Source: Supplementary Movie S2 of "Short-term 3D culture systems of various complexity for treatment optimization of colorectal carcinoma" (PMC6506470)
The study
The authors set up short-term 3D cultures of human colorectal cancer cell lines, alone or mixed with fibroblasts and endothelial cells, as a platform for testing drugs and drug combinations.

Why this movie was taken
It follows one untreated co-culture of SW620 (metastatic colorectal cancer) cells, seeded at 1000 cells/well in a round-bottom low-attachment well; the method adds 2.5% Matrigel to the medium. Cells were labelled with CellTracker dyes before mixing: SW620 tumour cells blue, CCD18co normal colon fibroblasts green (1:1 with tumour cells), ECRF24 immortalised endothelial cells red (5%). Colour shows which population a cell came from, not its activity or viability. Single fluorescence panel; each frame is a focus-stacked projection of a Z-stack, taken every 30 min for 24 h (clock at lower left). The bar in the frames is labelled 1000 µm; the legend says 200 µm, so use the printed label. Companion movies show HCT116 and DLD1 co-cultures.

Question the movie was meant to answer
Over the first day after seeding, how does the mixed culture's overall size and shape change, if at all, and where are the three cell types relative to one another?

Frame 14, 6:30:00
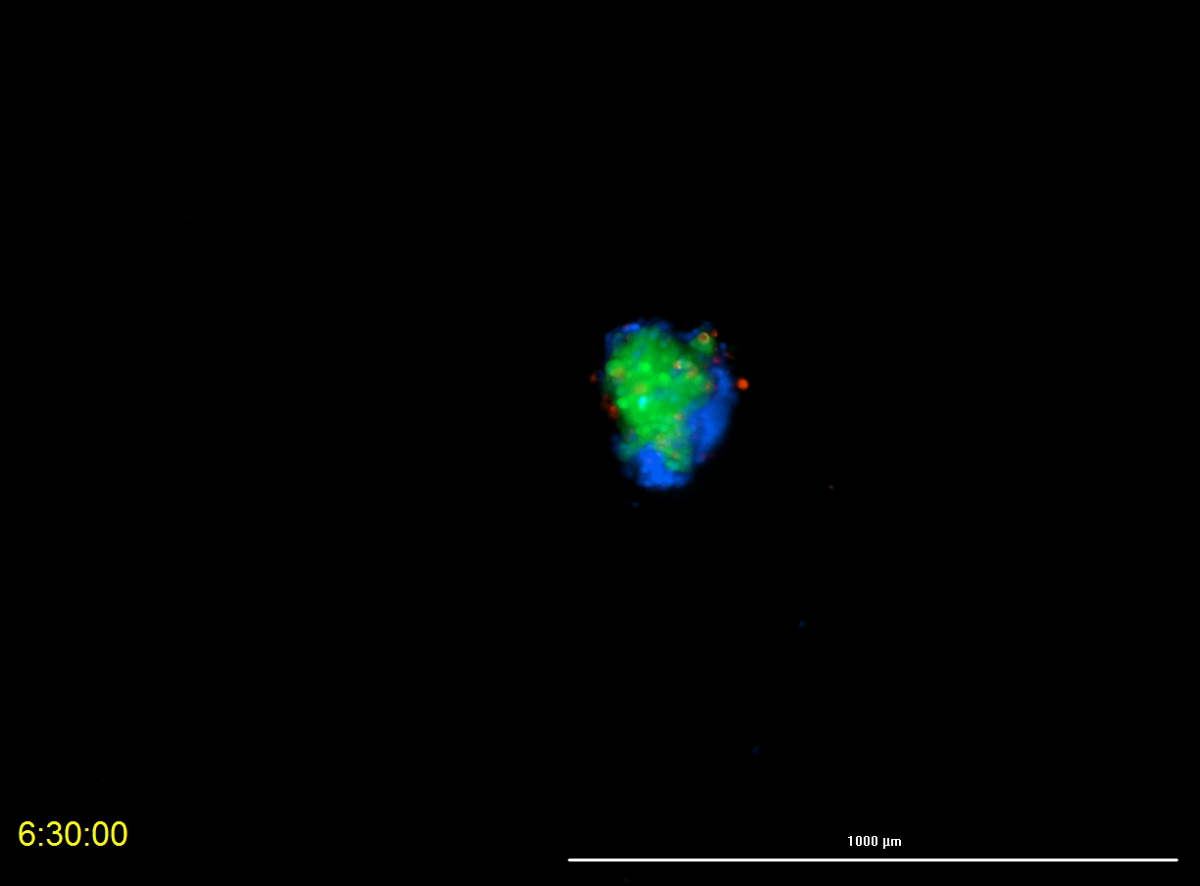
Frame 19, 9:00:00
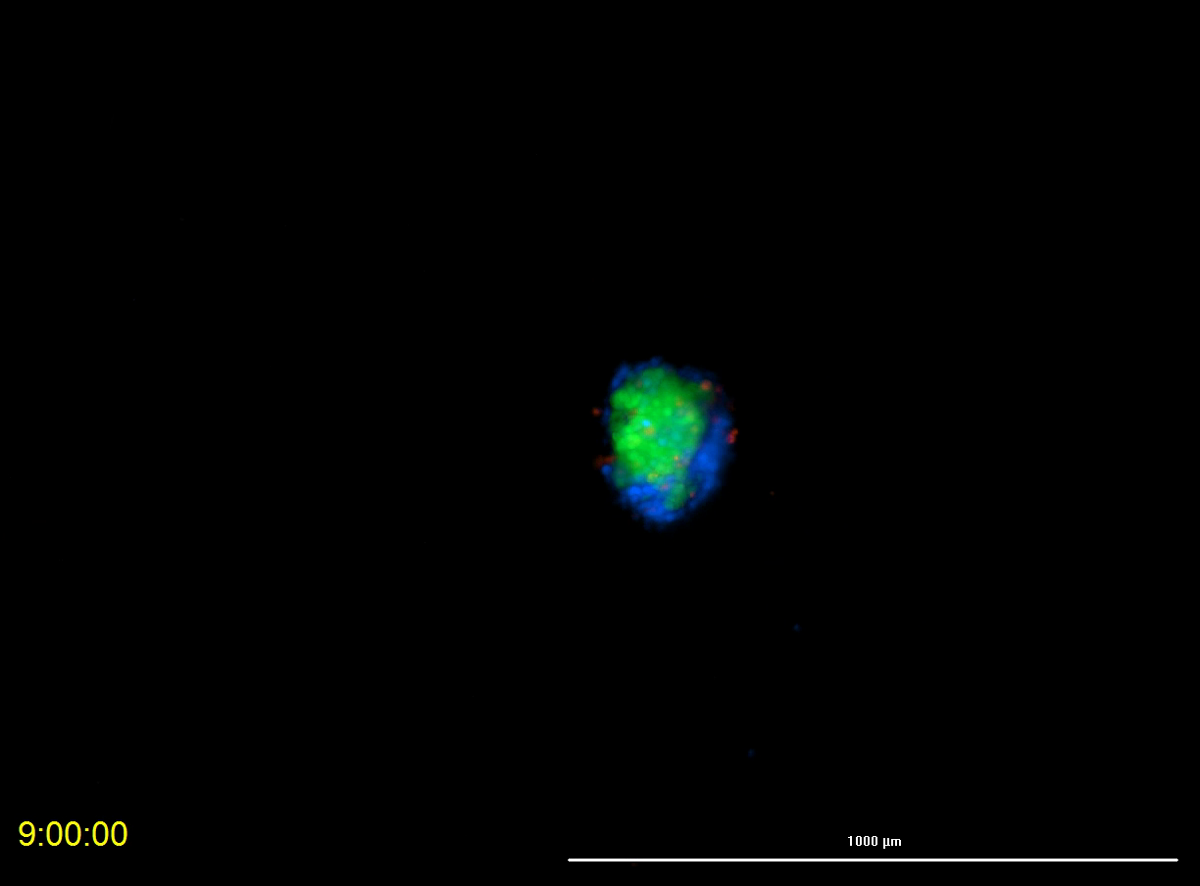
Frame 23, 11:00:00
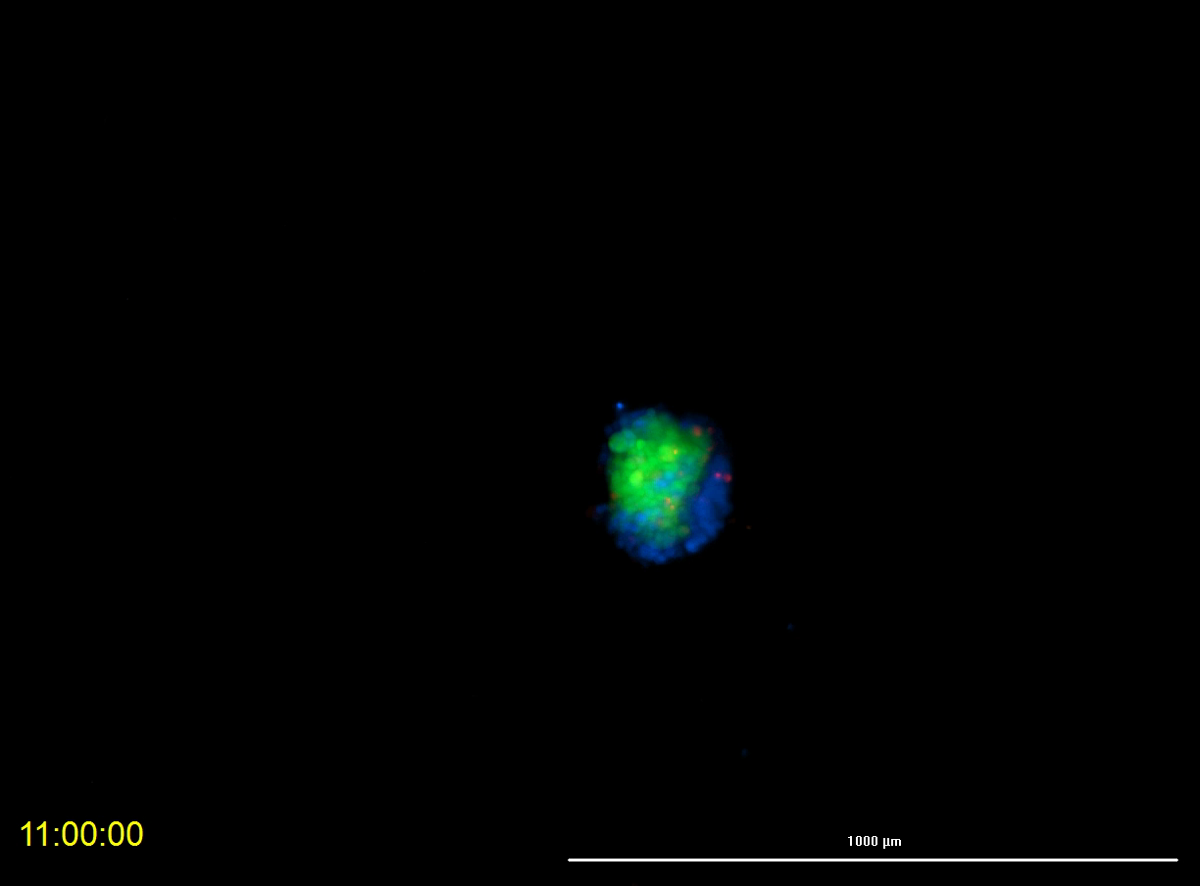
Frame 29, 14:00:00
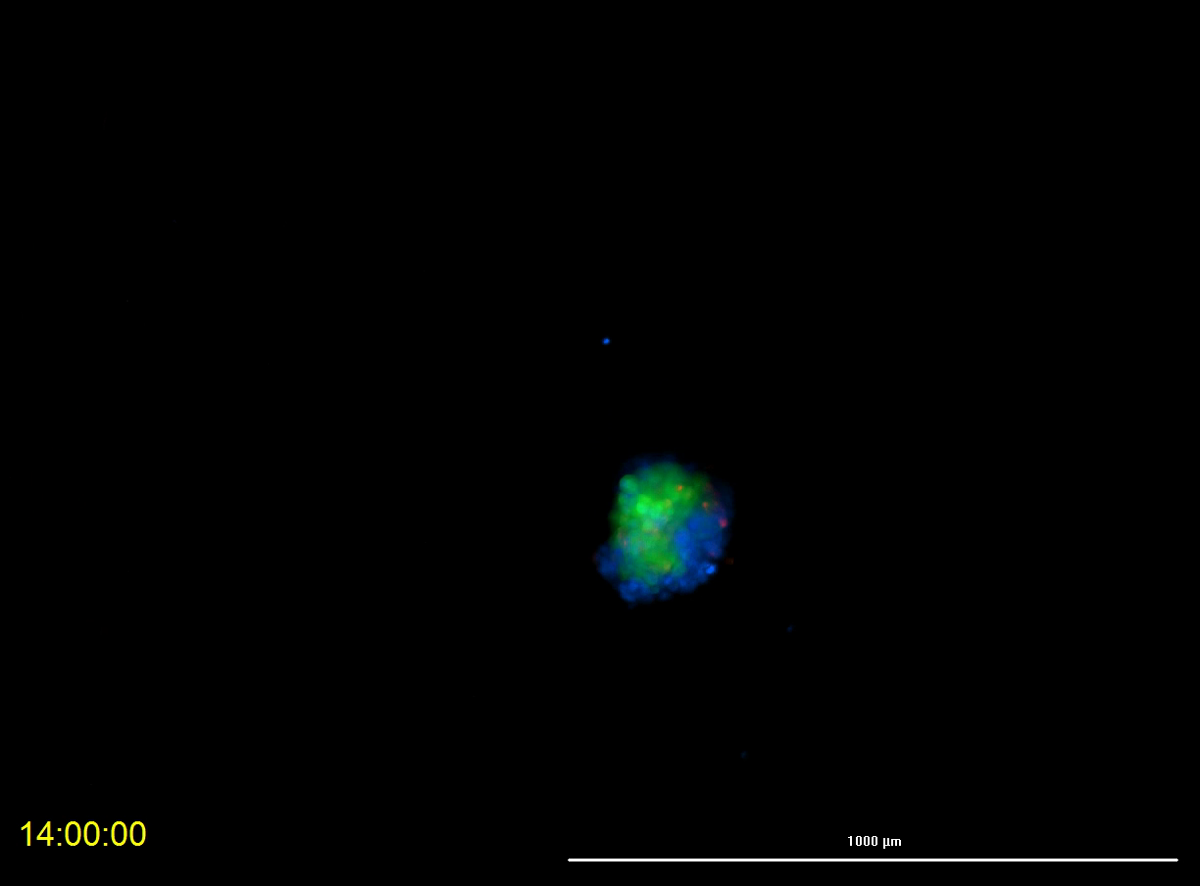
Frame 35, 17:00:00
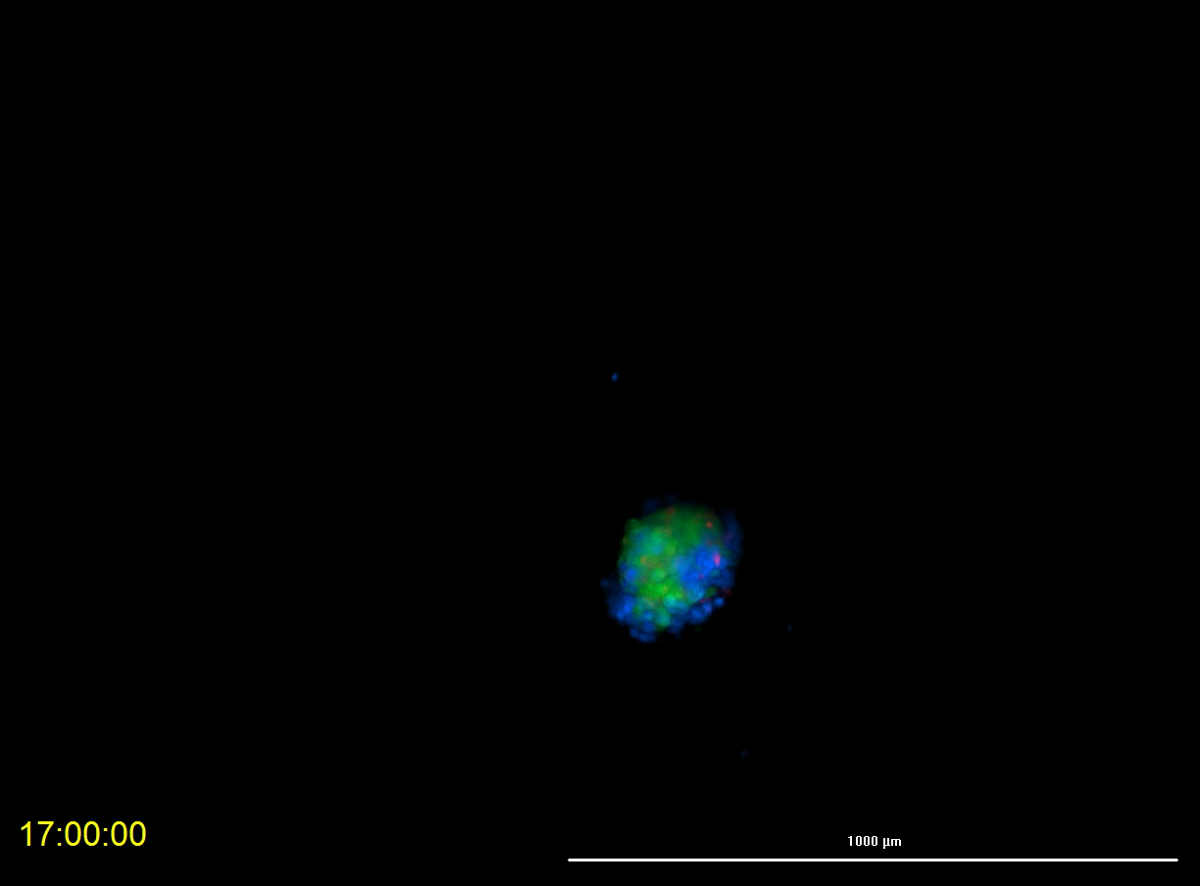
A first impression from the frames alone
An SW620 cell leaves the mass against its slide, then jumps abruptly away. Frames: a bright tumour-labelled spot over the core travels with the body until about 9:30. A similar spot then moves toward the trailing edge and a bright cell stands outside by 11:00, so they may be the same cell. That cell stays near the margin until 12:00, is about 70 µm farther out by 12:30, and then slows. Crawling at that speed is unlikely. Inference: the cell may be held by an outer matrix strand while the body slides beneath it, then recoil when its contact with the body fails. Local flow or expulsion of a dying cell are alternatives, and the link to the earlier spot is tentative.

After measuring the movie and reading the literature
A loose cell wanders, then leaves the cluster
In one culture, one small tumour-labelled object roams over a forming cancer co-culture for about eight hours, steps out of it and lingers about 300 µm from its centre; two similar but less certain exits appear in a second culture, none in a third, and nothing shows that a stretched strand snapped.

The cause cannot be tested here: depth is lost in the projection, the matrix is unlabelled, viability was not measured, and images are 30 min apart. What can be checked is the path.

As SW620 cells, fibroblasts and endothelial cells draw together and the body slides down the field, one small tumour-labelled object comes out at its upper, trailing side. The exit is real. Corrected with two fixed debris spots, it rests beside the margin from 11:00 to 12:00, moves 70 µm outward by 12:30, then 23, 13, 13 and 1 µm per half hour. Stage jitter does not explain it.

Its history changes the reading. The bright spot over the core is probably the same object, as the first reader suspected, but it was not riding with the tissue. A spot followed from 3:00 wanders over the body, with relative steps of 41, 59 and 51 µm before the big one. After exit it drifts back with the sinking body, then reverses several times. It fades while body and debris do not. The jump is one stretch of a long erratic track, and four steps cannot show elastic recoil. No strand is visible, though an unlabelled strand would not be.

In DLD1, two objects leave the same side within about two hours while a red object nearby moves the other way. One is faint and one is linked across a gap, so this is a partial repeat. HCT116 shows none. Different labels leaving by one route fit a shared local cause somewhat better than private tethers.

My best explanation, passive shedding of a loosely held cell, stands at about 55%. Against it, the exit itself is directed, a red object in HCT116 moves far more smoothly, inward-moving red objects exclude a uniform current, and a dense free cell should have rolled back. Recoil stays possible at about 17%. Crawling is unlikely: published SW620 blebbing migration, 0.4 µm/min, is about six times too slow.

The source paper uses the movies for localisation; the passages, Fig. 3, Fig. 1 and supplement text read do not describe detachment. Live detachment of single cells from free-floating tumour organoids, with stalks and apoptosis, is published for ovarian cancer. What is left as new is small: wandering before exit and a fast outward step, in one well-tracked object.

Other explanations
1. Elastic recoil of a strand after contact fails (first reader), about 17%. For: pause, one large step, then 23, 13, 13, 1 µm; a similar slowing of the blue DLD1 spot; directed exit. Against: steps of 51-59 µm happened before the jump; the object later reverses both ways; no strand at gain 30, a weak test because matrix is unlabelled. Four steps at 30-min sampling cannot identify elastic decay.
2. Expulsion or push by the compacting body, about 15%. For: several objects leave the trailing side. Against: if the track identity holds, 8 h of wandering came first, so it was not squeezed out of packed tissue.
3. Active crawling, about 8%. For: rounded SW620 cells can migrate by blebbing. Against: the one published speed found, 0.4 µm/min on PAI-1 (PMC3283740), gives 12 µm per 30 min against 70 µm here; step directions show little persistence outside the exit; low-attachment plate.
4. Imaging artefact, about 5%: the fixed debris argue against stage and splice; the exit outside the body does not need the earlier track.

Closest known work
NEAREST: PMC6137025 (opened in passages): live imaging of free-floating ovarian cancer organoids; cells detach singly or in groups into free space (85 events in OV90, 23 in OVCAR3), with stalks linking the leaving cell to the parent mass, and apoptosis scored during detachment. Same: single cells leaving an unembedded tumour aggregate, possibly tethered. Different: ovarian monoculture, methocel, 10-min imaging. Left as new: only the wandering before exit and the fast outward step in a colorectal co-culture, from 1 tracked object.
PMC3283740 (opened in passages): blebbing SW620 migration at 0.4 µm/min on a coated substrate; same line, adherent, slower.
PMC7787963 (opened in passages): fibroblast aggregation and compaction in U-bottom low-attachment wells; no shedding in the passages read.
PMC9465044 (abstract only): matrix shear drives apoptotic extrusion from breast acini; different tissue, imposed strain.

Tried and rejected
Stage jitter as cause of the jump: rejected with two fixed debris spots. Visible strand at high gain: only compression blocks seen. Uniform bulk flow: rejected, since red objects move inward while others go outward. Fading of the whole field: rejected. The red DLD1 track in a check was lost and redone; the green values before frame 38 and at frame 49 in a check are the body edge and were not used. Checks printed nothing and a check failed; none is used. A fixed end distance was dropped: the SW620 object comes back to 265 µm by frame 49 and the DLD1 green cell keeps drifting out.

